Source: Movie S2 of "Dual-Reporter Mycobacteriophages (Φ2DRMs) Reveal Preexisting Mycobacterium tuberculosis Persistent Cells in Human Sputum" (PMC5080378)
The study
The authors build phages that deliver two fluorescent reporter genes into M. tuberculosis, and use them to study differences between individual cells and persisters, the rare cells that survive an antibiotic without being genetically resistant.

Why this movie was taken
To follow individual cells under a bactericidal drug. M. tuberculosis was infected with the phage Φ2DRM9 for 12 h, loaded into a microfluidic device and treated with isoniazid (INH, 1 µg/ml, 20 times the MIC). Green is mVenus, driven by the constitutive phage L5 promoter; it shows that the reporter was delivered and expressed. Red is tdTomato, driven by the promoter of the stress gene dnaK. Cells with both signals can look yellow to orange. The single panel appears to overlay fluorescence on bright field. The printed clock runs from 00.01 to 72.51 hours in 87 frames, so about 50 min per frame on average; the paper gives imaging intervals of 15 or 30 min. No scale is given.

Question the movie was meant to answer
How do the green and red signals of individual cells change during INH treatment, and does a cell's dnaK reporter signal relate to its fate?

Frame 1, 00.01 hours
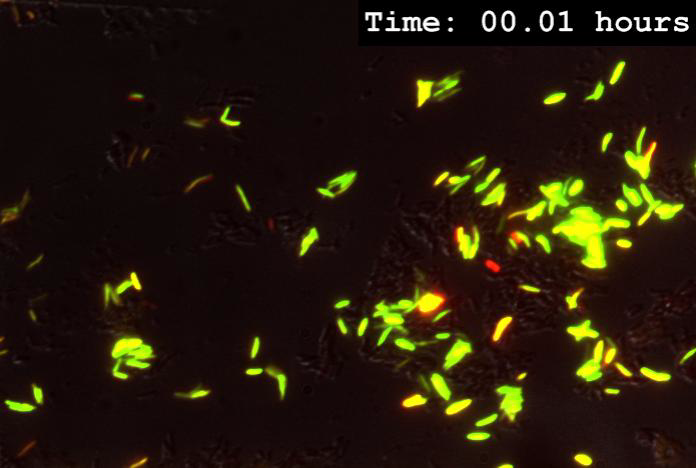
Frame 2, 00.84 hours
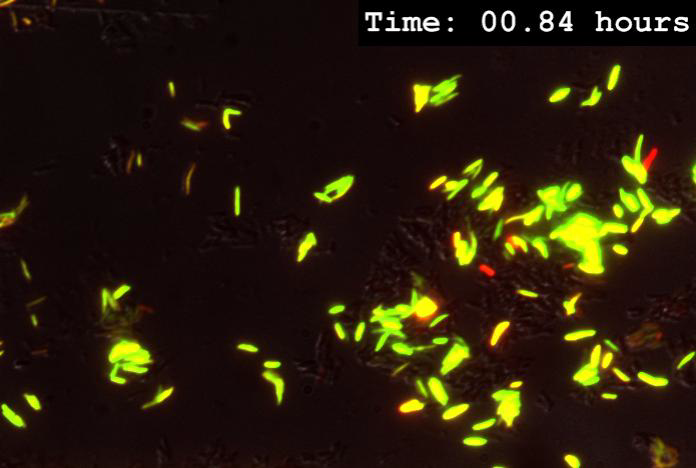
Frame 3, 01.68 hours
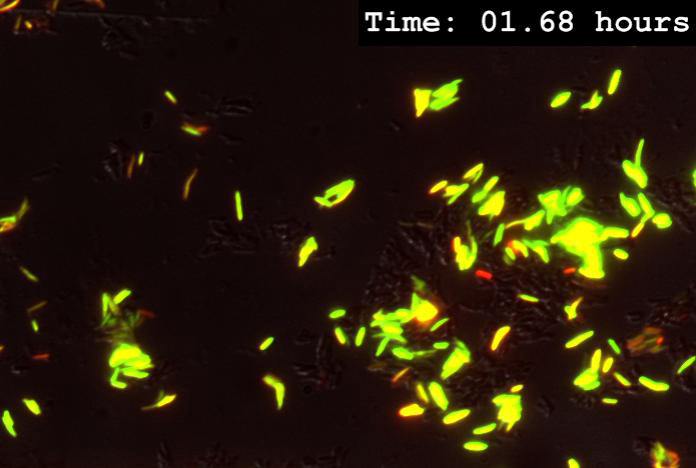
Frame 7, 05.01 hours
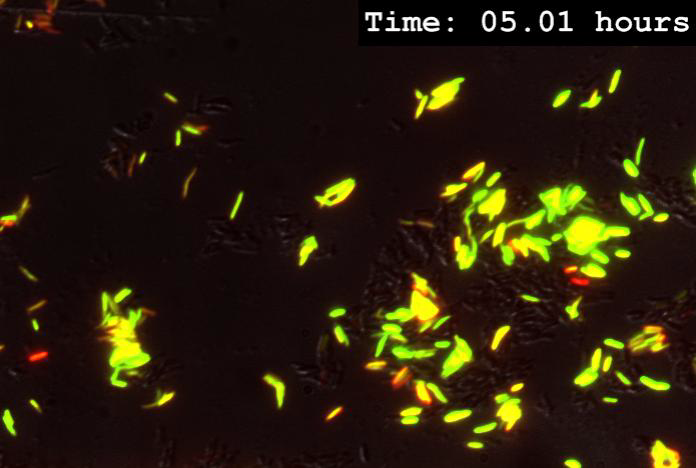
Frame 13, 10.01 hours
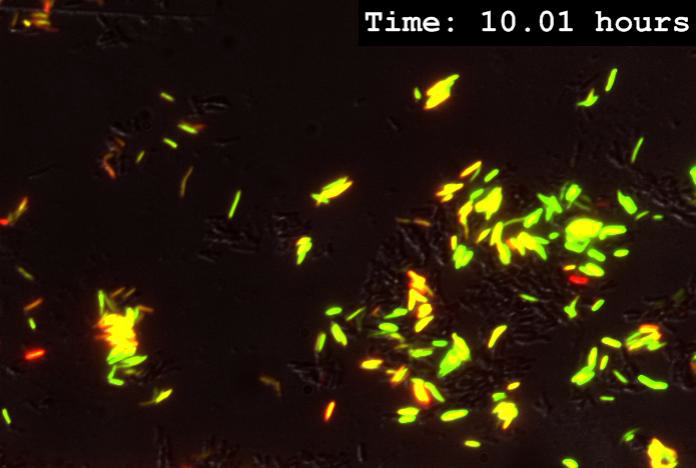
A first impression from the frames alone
One rod switches on tdTomato before mVenus and keeps it to the end. Seen: this cell goes from bare outline to strong tdTomato by about 3.3 h with little mVenus, gains mVenus for most of the first day, later loses mVenus, and is the brightest tdTomato cell at 72.5 h, without evident growth. Known: the constitutive promoter normally marks delivery and expression. Inference: a stress promoter running ahead of it suggests a distinct physiological state when the reporter was first expressed, rather than only late infection. A newer or larger tdTomato pool and display saturation could explain the persistence.

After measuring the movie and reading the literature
One rod turns red fast, green slowly
One drug-treated tuberculosis cell shows its stress-reporter red signal rising far faster than its delivery-marker green signal and stays the brightest red cell to the end, but a red-rich start did not predict lasting red among 19 late-starting cells, and its late loss of green happens across the whole picture at once.

What could not be tested comes first. There are no unsaturated traces, no swapped fluorophores and no drug washout, so neither promoter activity nor survival of this cell is established. The one fate test that the movie allows came out against the idea.

Seen. The rod is already present as an outline in frame 1. Its core red over the first five frames is 9, 27, 87, 165, 189 and its green 8, 16, 26, 38, 36. Red crosses 25 to 100 grey levels in 0.9 h, green in 6.2 h. Green is already rising in frames 2-4, so the signal is 'red far faster', not clearly 'red before green'; some early green may be tdTomato's green intermediate. Of 19 late starters it has the highest red-to-green ratio at onset (3.64; next 2.31), and it is the brightest red object at the end (211; next 127 and 95).

Is its green slow? Against the mVenus-only Movie S1 (median 4.7 h, different display scale) no; against late starters in its own movie yes, since 12 of 15 rose faster. Maturation argues the other way, as mVenus matures faster than tdTomato in yeast. Strong dnaK output and weak phage-promoter output is the likely cause, but it is inferred.

The later story is largely imaging. Red clips from frame 4-5 and green from about frame 17 to 61. The green loss is field-wide: 18 of 18 mid-bright peaks fall between frames 61 and 62, with a second step at 71 to 72. Whether lamp, acquisition, scaling or bleaching caused it is unknown.

Does a red-rich start mark a lasting cell? Among 19, 9 were red-rich at onset and 1 of those 9 (this rod) stayed above 60 at the end; so did 1 of 10 others, probably through the survivor clump. Rho is 0.12 (p=0.63), and -0.04 without this rod; one cell per clump gives 0.31 (p=0.31, n=13). The next two survivors led in green in frames 3-6 but were slightly red-biased in frames 1-2, and a dim survivor was red-led. These are hand-picked cells in crowded areas, so a modest link is not excluded.

The authors show this rod in Fig. 5a and circle it as a survivor. They report occasional dnaK switching, survivors with high tdTomato and low to medium mVenus, bleaching of mVenus and a possibly inactive phage promoter. What they leave out, in what I read, is the relative speed of the two signals in one cell. This is one vivid example of a class already in the paper.

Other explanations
(1) Distinct physiological state at first expression that also favours survival, about 10%. For: extreme ratio, slow green compared with 12 of 15 other late starters, brightest final red. Against: 8 of 9 red-rich cells faded to 13-41; no correlation in 19. Untested: viability, regrowth.
(2) Display gain as the sole cause, about 10%. For: gains are unknown, so absolute 'first' depends on them. Against: 10 of 19 late starters shown with the same gains were not red-rich.
(3) Fluorophore maturation, about 3%. Against: in yeast mVenus matures in 21 min and tdTomato in 93 min, which favours green first; not measured in M. tuberculosis.
(4) Focus or arrival, about 2%. Against: outline present in frame 1, red sharp while green is weak.
(5) For the persistence only: stable tdTomato in a dead or silent cell. Not distinguishable from survival here. A counterexample to saturation alone ensuring persistence is the cell at x=421, y=382, whose red fell 218->23 in one frame (72->73), n=1.
(6) For the green loss: field-wide change of illumination, acquisition, display scaling or bleaching. That it is field-wide is shown (18 of 18 peaks); which cause is unknown.

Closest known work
Nearest, opened: PMC5080378 (source). Same: the same rod, its late tdTomato survival, single-cell dnaK induction, low mVenus in survivors and a possibly inactive PL(L5). Left as new: only that in this one rod red rises about 7 times faster than green, and that onset ratio did not predict final red in 19 cells. PMC7716392 PerSort (opened, passages): cells that translate a neutral reporter poorly are drug tolerant; shares the idea of weak reporter output marking persister-like cells, differs in reporter, in sorting rather than time-lapse, and in having no stress promoter. PMC8938947 (opened, passages): maturation of mVenus and tdTomato in yeast. PMC2654538, PMC5589797 and PMC5042079: search results only, not opened; related tools, and nothing about reporter order in the openings shown.

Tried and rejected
Arrival or refocus: outline in frame 1. Cell-specific mVenus loss: field-wide. Growth: none clear, bloom limits it. Onset ratio as predictor of final red: rho 0.12, p=0.63, n=19. Weak points of that test: the 19 were hand-picked from 35 automatic candidates among 166 peaks, windows are fixed and can catch neighbours (the one 'other' cell with end red 80 probably shares the clump of survivors A and B), and red is clipped. Survivors A and B, back-tracked in the same crowded clump, were green-leading in frames 3-6 (R/G about 0.73 in frame 4, close to 0.6-0.7 for green-only cells), but their R/G was 1.1 in frame 2 and 1.1-1.4 in frame 1 (dim). So calling them plainly green-first would be too strong. A third, dim survivor, C, was red-led (R 50, G 22 in frame 4; end 59), which goes the other way. My first draft called slow mVenus ordinary on the basis of Movie S1; the same-movie comparison (12 of 15 faster) speaks against that.

